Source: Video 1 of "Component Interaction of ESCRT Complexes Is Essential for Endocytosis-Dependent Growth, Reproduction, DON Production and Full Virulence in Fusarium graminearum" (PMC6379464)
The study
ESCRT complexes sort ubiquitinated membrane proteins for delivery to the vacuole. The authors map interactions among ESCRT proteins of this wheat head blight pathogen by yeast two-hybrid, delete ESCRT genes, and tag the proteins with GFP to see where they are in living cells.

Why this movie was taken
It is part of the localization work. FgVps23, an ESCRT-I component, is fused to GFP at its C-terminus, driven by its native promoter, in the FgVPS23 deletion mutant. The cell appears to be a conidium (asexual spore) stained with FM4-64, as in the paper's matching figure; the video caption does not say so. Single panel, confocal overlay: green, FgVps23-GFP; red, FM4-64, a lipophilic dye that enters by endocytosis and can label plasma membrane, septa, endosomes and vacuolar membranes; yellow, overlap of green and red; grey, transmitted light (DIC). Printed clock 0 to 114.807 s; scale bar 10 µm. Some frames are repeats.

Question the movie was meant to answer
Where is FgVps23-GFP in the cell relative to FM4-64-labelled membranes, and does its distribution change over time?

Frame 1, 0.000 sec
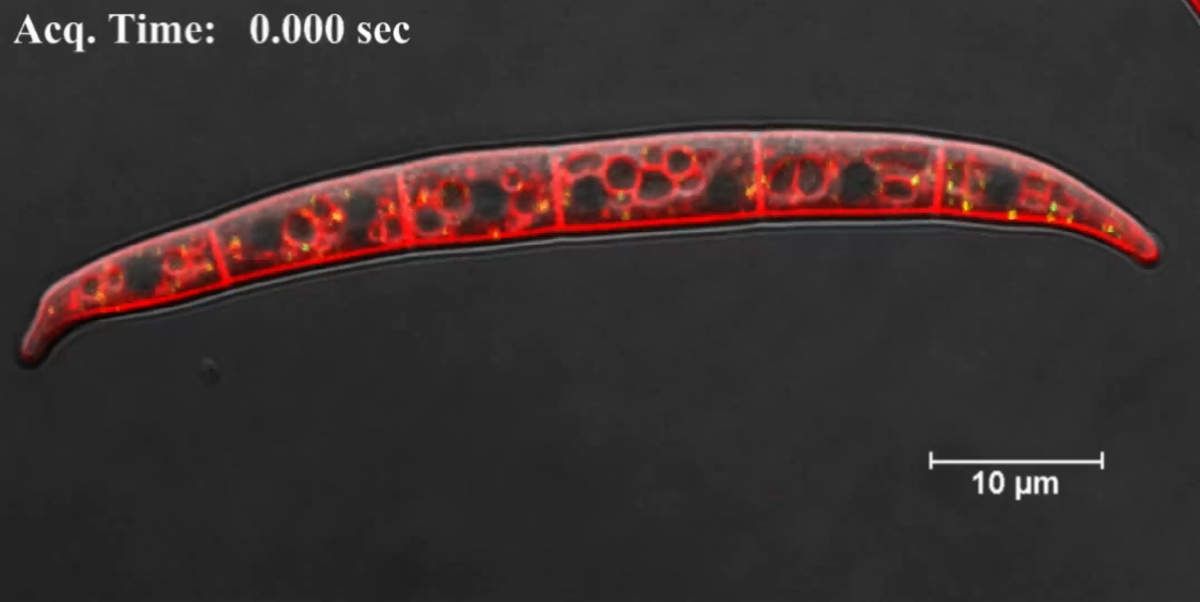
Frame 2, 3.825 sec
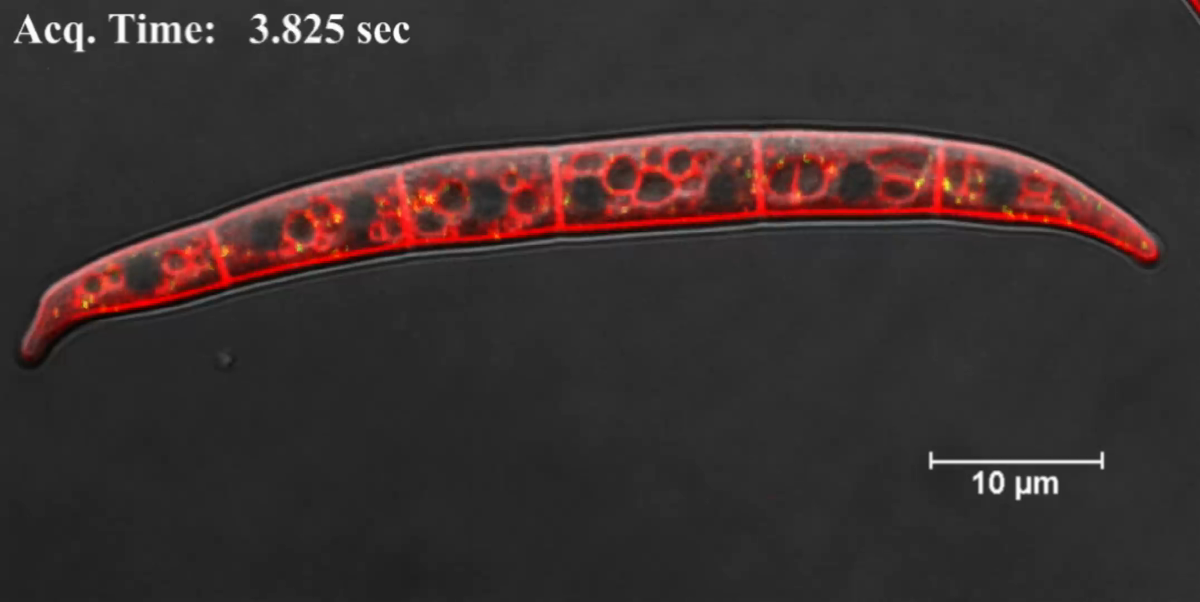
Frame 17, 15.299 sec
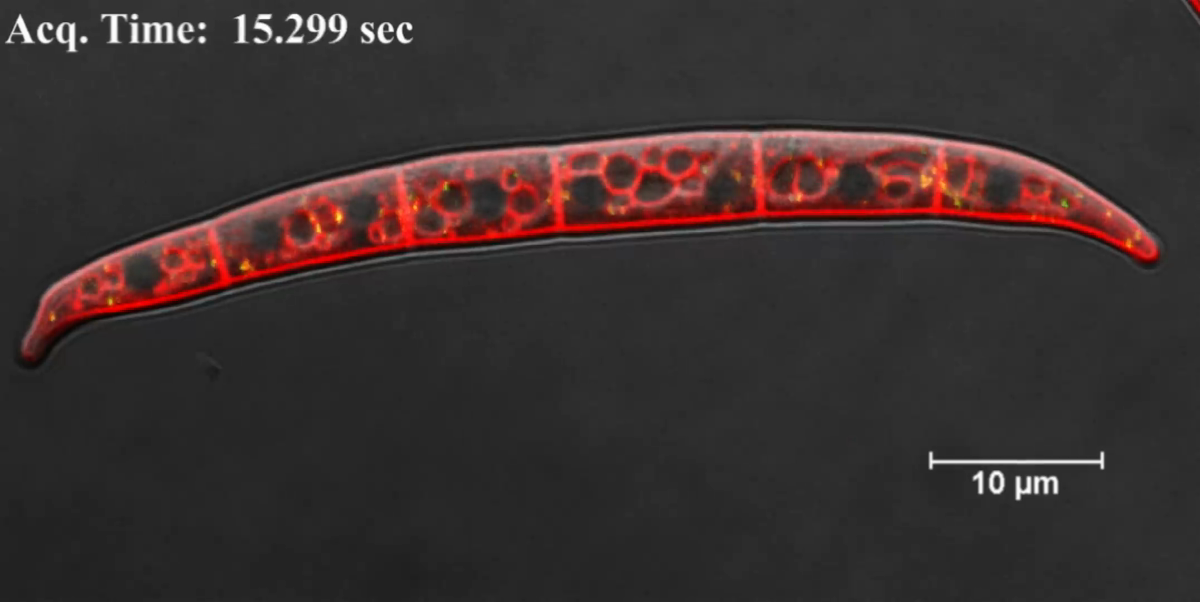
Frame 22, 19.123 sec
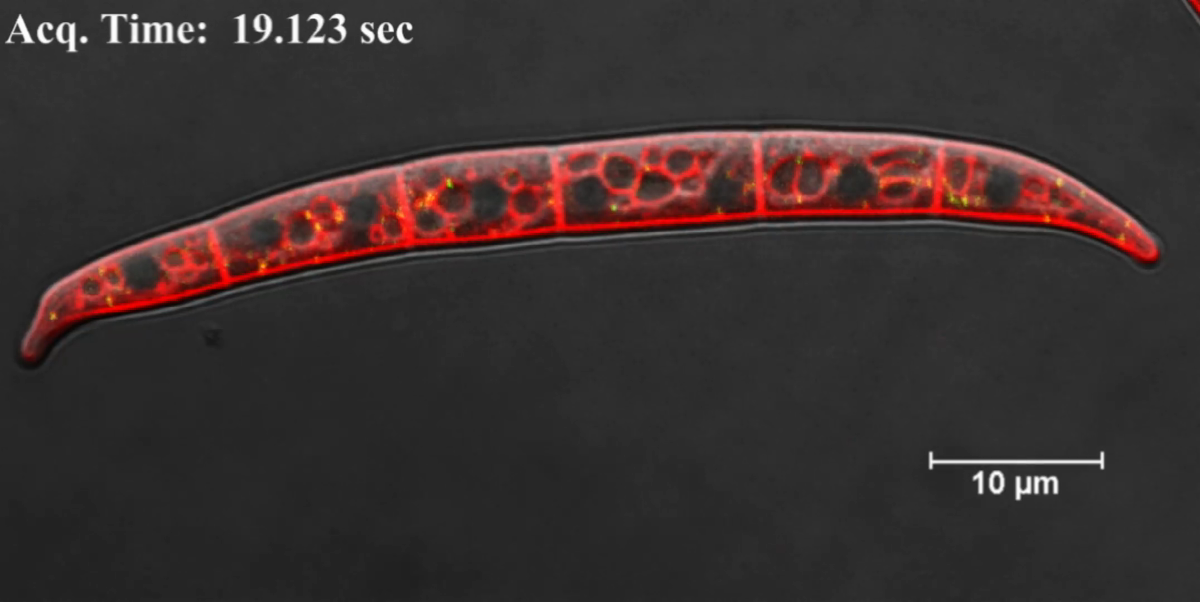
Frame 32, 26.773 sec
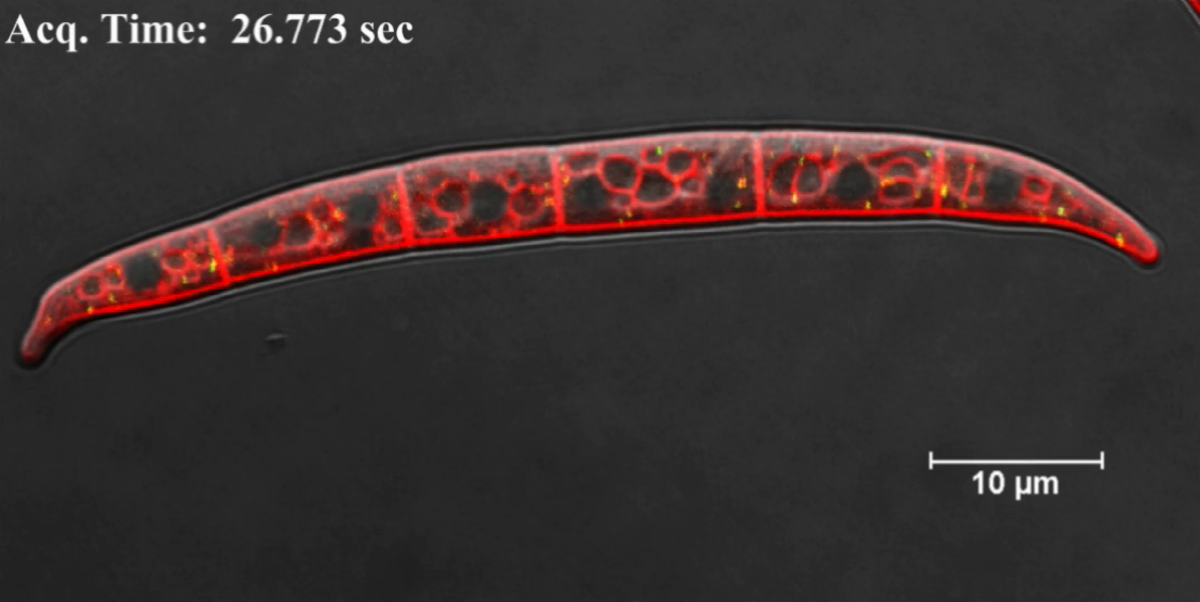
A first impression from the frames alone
The docked punctum becomes GFP-rich late, while a neighbouring cluster keeps both signals. Seen: for most of the movie the vacuole-docked punctum is strongly double-labelled. From about 99 s (frame 127) to the end its brightest part looks clearly GFP-dominated. In the same scans the third compartment's septum-side cluster, a few µm away, still shows strong FM4-64 and GFP together. A uniform dye fade (about 12%) should shift both alike, and the spot persists too long for lag between channels to explain the mismatch easily. Inference: the site may be changing composition, by ESCRT-I accumulating, by FM4-64-bearing membrane being passed to the vacuole, or by replacement with a different endosome. If real, this could be a maturation or delivery step at a docking site. The notes treated this site only as persistent.

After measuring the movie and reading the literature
A yellow endosome spot turns green late
In one fungal spore, a spot of a protein-sorting machine beside a small vacuole turns from yellow to green late in the movie, mostly because red-dyed membrane leaves the place; whether one spot split or a second spot took over cannot be settled.

What cannot be tested comes first. The movie is a single-plane colour overlay of one FgVps23 cell, so there are no raw channels, depth, endosome markers or second FgVps23 cell. The test that could be run, whether the same spot is followed throughout, came out badly: its largest jumps (6.7, 5.4 and 5.1 px) fall at scans 24-26, as it changes colour.

FgVps23 marks ESCRT-I, which sorts cargo on endosomes that often sit beside the vacuole. The first reader saw one vacuole-docked punctum turn from yellow to green, and the pixels confirm it. The GFP:FM4-64 ratio is 0.32-0.67 for the first 69 s and 0.94-1.31 in the last five scans. Early red is clipped, so the real loss of dye is at least as large as measured. Fading of 8-14% and sub-pixel drift do not explain it.

Most of the change is loss of red. In a fixed box, dye falls about 40% while GFP holds until scan 28. Integrated GFP of the spot rises about 20-25%, near its scatter, although its peak contrast rises by about half. The red strand brightens again higher up, and in the last two scans an orange and a green punctum lie side by side. I favour local movement or remodelling of dye-rich membrane away from an ESCRT-I spot (about 50%). Arrival of a second, dye-poor endosome is close behind (about 33%): the patch elongates at scans 21-23 and then becomes compact and bright. Local movement out of the plane is possible. Division of one endosome, maturation and delivery of dye to the vacuole are all untested.

Counts limit the claim. Of 30 long tracks in six movies, two go from below 0.6 to above 0.8, both in this cell, and none goes the other way. Two lose red without losing green, this one and an FgVps22 punctum in Video 3. GFP-dominated puncta, and green puncta with an orange neighbour, occur in all six movies, so the final pair is not distinctive. The neighbouring cluster does keep both colours, but its red is near clipping.

The paper reports mobile puncta beside vacuoles co-localizing with FM4-64, at single time points; Figure 2 shows dye uptake without GFP. The nearest opened study shows yeast prevacuolar endosomes persisting while cargo leaves, and Aspergillus work shows vacuole-side ESCRT structures with FM4-64. What remains is one ratio change at one site: a modest new instance of known endosome behaviour.

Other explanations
1. A second, dye-poor endosome arrived and replaced or merged with the first (about 33%). For: the green patch elongates at scans 21-23 (area 93-97 px against 48-73 in scans 0-18), dots lie below-left, it is compact and brightest at 24-25, and tracking jumps 6.7 px there. Against: arrival not resolved at 3.8 s; integrated GFP settles near 7,500, not double.
2. The dye-bearing part merely left the focal plane (about 12%). For: one plane, a vacuole changing shape. Against: whole-cell drift under 1 px and sharpness stable, which does not exclude a local move.
3. One endosome matured, by ESCRT-I gain or dye delivery to the vacuole (about 4%). For: several-scan rise, brighter peak. Against: integrated GFP up about 20-25%, near scatter; no sign of dye arriving was identified.
4. Bleaching, clipping or channel lag (about 1%). Against: fade 8-14%; clipping hides rather than makes the fall; five consecutive scans.

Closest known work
Nearest: PMC7338053 (opened, passages). Yeast prevacuolar endosomes persist beside the vacuole, undergo fission and fusion, and pass cargo by apparent kiss-and-run while Vps8-GFP stays. Same: a green endosome marker persists while a second signal falls. Differs: protein cargo, bleaching, z-stacks; no ESCRT-I/FM4-64 pair.
PMC2884189 (opened, passages): Aspergillus ESCRT-III-GFP on motile endosomes and static FM4-64-positive aggregates at vacuole junctions; dye reaches different endosomes at different times. Same: location and a reason for unequal dye. Differs: no site followed through a ratio change.
PMC5665648 (opened, passages): yeast ESCRT-III/Vps4 lifetimes 3-45 s and static perivacuolar objects. Differs: other complexes, no FM4-64 ratio in what I read.
PMC5415202 and PMC11914609: abstracts only.
What is left as new: one ESCRT-I site in a Fusarium spore where the dye ratio changes within about 40 s. Not a new mechanism.

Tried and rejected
Uniform fade: 8-14%, too small. Drift or whole-cell defocus: under 1 px, sharpness stable. Clipping as the cause: it works against the fall. Large ESCRT-I accumulation: integrated GFP up about 20-25%, though the peak is brighter. Uniqueness: GFP-dominated puncta and green/orange neighbours occur in all six movies. Clean neighbour control: red near clipping. Secure identity through the switch: not supported, largest jumps at scans 24-26. The site was chosen because it looked striking; its log2 ratio change (+0.81) ranks second of 30, SD 0.39.

